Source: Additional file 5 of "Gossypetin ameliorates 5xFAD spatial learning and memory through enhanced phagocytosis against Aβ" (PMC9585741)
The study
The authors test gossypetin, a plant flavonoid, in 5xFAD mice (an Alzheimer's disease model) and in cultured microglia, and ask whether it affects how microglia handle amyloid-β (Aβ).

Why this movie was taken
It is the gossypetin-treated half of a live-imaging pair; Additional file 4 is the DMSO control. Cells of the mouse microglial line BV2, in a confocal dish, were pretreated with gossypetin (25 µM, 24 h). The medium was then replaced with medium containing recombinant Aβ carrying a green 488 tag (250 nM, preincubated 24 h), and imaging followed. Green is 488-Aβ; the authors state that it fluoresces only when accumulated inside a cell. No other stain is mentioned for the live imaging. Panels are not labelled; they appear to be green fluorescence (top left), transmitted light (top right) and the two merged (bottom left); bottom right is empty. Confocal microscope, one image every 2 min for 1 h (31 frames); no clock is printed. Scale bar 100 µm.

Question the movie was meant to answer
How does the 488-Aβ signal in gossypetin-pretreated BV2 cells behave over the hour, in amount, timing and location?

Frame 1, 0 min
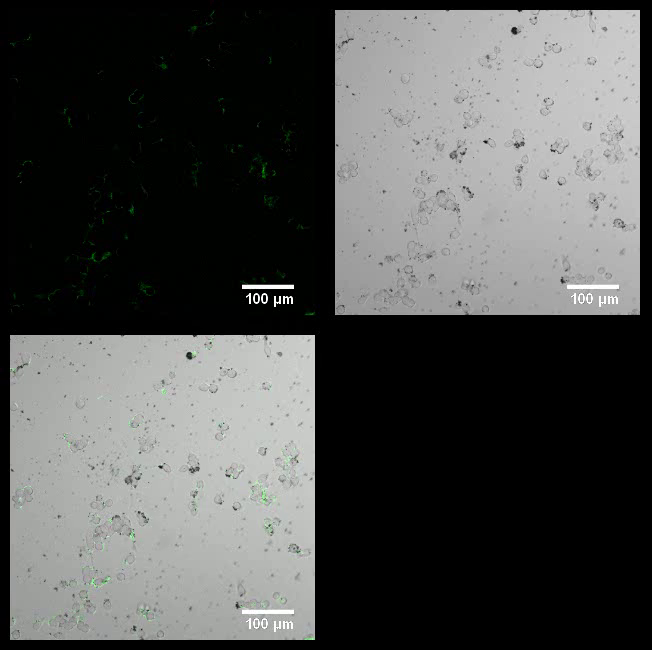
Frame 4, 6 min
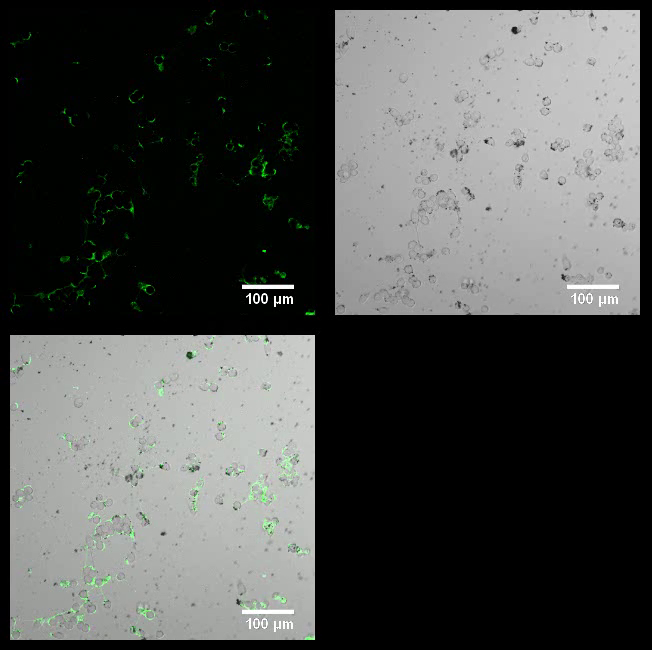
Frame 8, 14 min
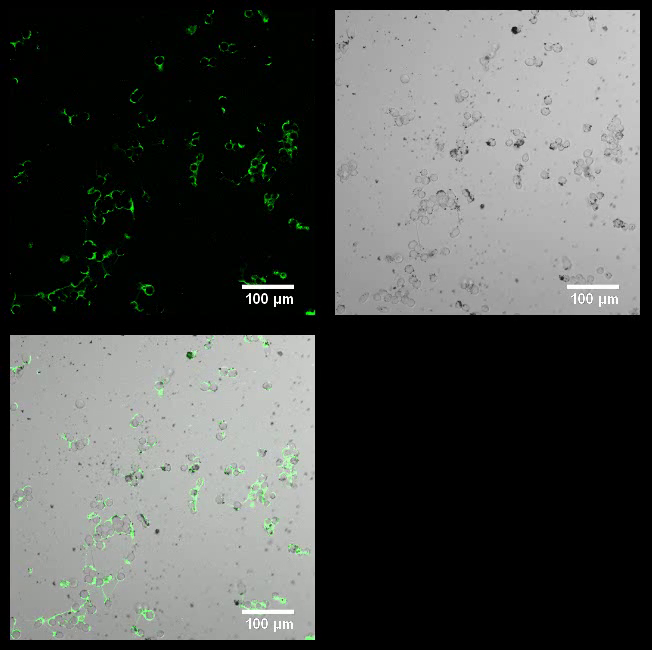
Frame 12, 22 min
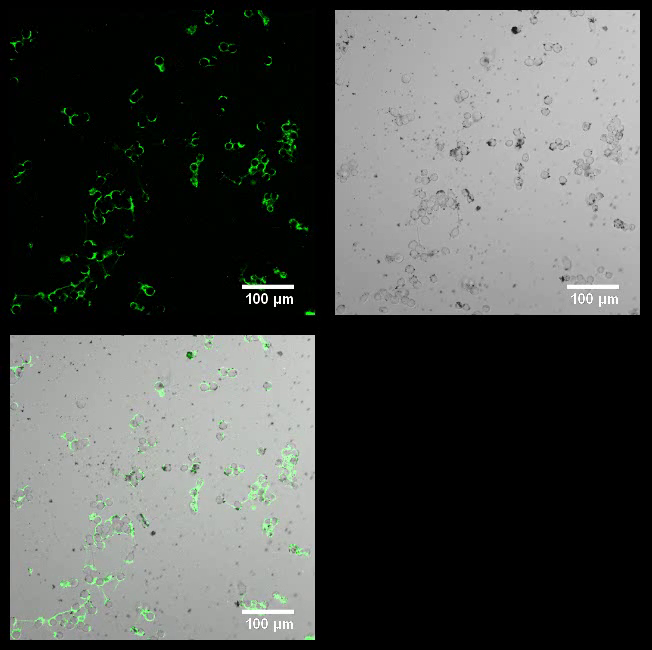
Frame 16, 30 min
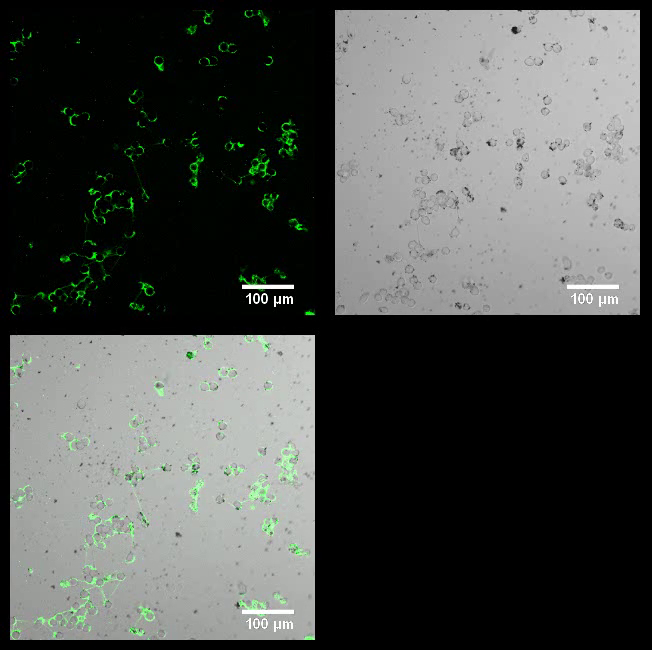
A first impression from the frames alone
488-Aβ stays as a marginal shell for an hour, and also shines off cells. Seen: rims and crescents strengthen on nearly stationary cells, while most centres stay dark and no puncta can be followed inward. Specks away from any obvious cell also fluoresce (e.g. frame 4, and more from about frame 18). Established: endocytosed cargo normally moves from peripheral vesicles toward deeper acidic compartments. Inference: much of the signal may be surface-bound or shallow Aβ rather than Aβ accumulated deep inside, which conflicts with reading all fluorescence as intracellular. Gossypetin could raise capture without speeding delivery. Vesicles too fine for this resolution remain possible.

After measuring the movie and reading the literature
Fluorescent amyloid stays at microglia edges for an hour
In two live movies, one drug-treated and one control, most labelled microglia-like cells (78 of 94 and 136 of 146 at one hour) carry their fluorescent amyloid at the cell edge with a much dimmer centre, so these movies show amyloid gathering at the margin and do not by themselves show that it was swallowed.

Microglia clear amyloid in two steps: they bind it at the surface, then carry it inward. The paper reads the green in this movie as the second step, because its 488-Abeta is said to shine only inside a cell. The test that would settle this, quenching outside label or marking the membrane, was not made and cannot be made from these pixels. What can be tested is where the label lies.

I outlined cells in transmitted light, blind to green, and measured green outward from each centre. At one hour, 78 of 94 labelled gossypetin cells have a centre under 30% of their rim, and 76 of 94 peak at or beyond 0.9 cell radii; the median peak is 1.1, on or just outside the outline. Isolated cells agree (19 of 21), so neighbours do not create the rim. Simulated filled cells or thick cytoplasmic shells look clearly different. Of 31 tracked cells whose rim grew, 28 showed almost no centre gain. The first reader's observation is confirmed for most cells.

It is not true of all. Sixteen of 94 gossypetin cells have appreciable central signal, two of 31 tracked centres filled substantially, and the mean gossypetin centre rises to 20% of the mean rim, against about 5% in DMSO. Some filled bodies are dark and condensed in transmitted light.

Off-cell light is real but minor: specks are 2-6% of bright pixels, mostly single pixels, and fewer than half recur in the next frame. Thin green tethers join some cells.

The DMSO movie shows the same shell (136 of 146 cells), dimmer. The shell therefore belongs to these assay conditions, not to gossypetin. The drug difference in amount is already plotted by the authors with n = 3 (Fig. S7C legend), as 'internalized' area. The passages and figures I could open do not describe location in the live cells; the S7 images were unavailable.

Outer-surface binding is the best explanation (about 0.6), but vesicles within 1-2 um of the membrane remain a serious rival (about 0.3), since a pixel is about 2 um. Fig. 4E shows internal puncta at one hour in fixed, detergent-treated primary microglia, so uptake in that preparation is not in doubt.

Surface adhesion before internalisation is already described in BV2 cells, with uptake after two hours (PMC11710528). What is left is a cell-by-cell map of the first hour and a caution: in these two movies, 'uptake' means accumulation at the margin until outside fluorescence is quenched.

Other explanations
Probabilities for rivals 1-3 are for the main source of the rim; they and 'surface' sum to about 1.
1. Already internal, in cortical endosomes or phagocytic cups within 1-2 um: about 0.3. For: thick crescents; Fig. 4E puncta. Against: peak at 1.1 R rather than 0.9, tethers, centre unchanged in 28 of 31 tracked cells. Not excluded: pixels are 2 um.
2. Thick cytoplasm around a dark nucleus: about 0.05. A 4 um shell predicts centre/rim 0.44 and peak 0.7; peak <=0.7 in only 9 of 94 gossypetin cells.
3. Display, compression, misregistration, saturation or neighbour overlap: about 0.03. Shift 0,0; isolated cells agree.
Separate and compatible with any of these: more internal Abeta outside this optical section, untestable without a z-stack; about 0.3 that it is substantial.
4. Gossypetin autofluorescence: under 0.05; DMSO has the same shell.
5. Dead cells or debris: explains some filled bodies, which are dark in transmitted light, and a few specks; not rims on clear round cells.

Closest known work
Nearest opened: PMC11710528 (conference abstract): BV2 cells show Abeta-oligomer surface adhesion and then internalisation after 2 h, mostly lysosomal by 24 h. Same: cell line, peptide, surface-first order. Different: two-colour reporter, no gossypetin. Left as new: only the cell-by-cell radial mapping every 2 min over the first hour, and its application to these gossypetin/DMSO movies.
PMC3981768 (opened in passages): BV-2, compound XD4; abstract says it raises Abeta binding to SR-A and so uptake; trypsin before ELISA; internal Abeta in z-stacks at 1.5 h. Same: a compound raising capture. Different: endpoint assay. Against the shell for soluble Abeta: its introduction says soluble Abeta goes rapidly to lysosomes.
PMC9585741 (source, opened in passages): same movies, read as uptake.
PMC8179537 (not opened, abstract): aggregates bind membrane receptors before endocytosis.
A further search for compounds raising surface binding rather than uptake found nothing closer.

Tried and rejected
- Neighbour overlap as the source of the rim: rejected; isolated cells and free arcs agree.
- Misregistration: rejected, best shift 0,0.
- Inward movement in the typical cell: not seen (28 of 31 and 67 of 71), but 2 and 1 tracked cells did gain >=30% at the centre.
- No growth in filled cells: centre/rim >0.8 in 7 of 84, 7 of 84 and 7 of 94 labelled gossypetin cells at frames 8, 16, 31; the 0.3-0.8 class went 4, 8, 9, so slight filling is not ruled out.
- 'More specks from frame 18': a gradual, noisy rise, not a step.
- Faster kinetics with gossypetin: time constants 32.8 and 39.4 min; too close to claim from one field each.
- Debris as main off-cell source: 0.5-4% of gossypetin debris specks glow.
- A check crashed on the DMSO half and was replaced by a check.

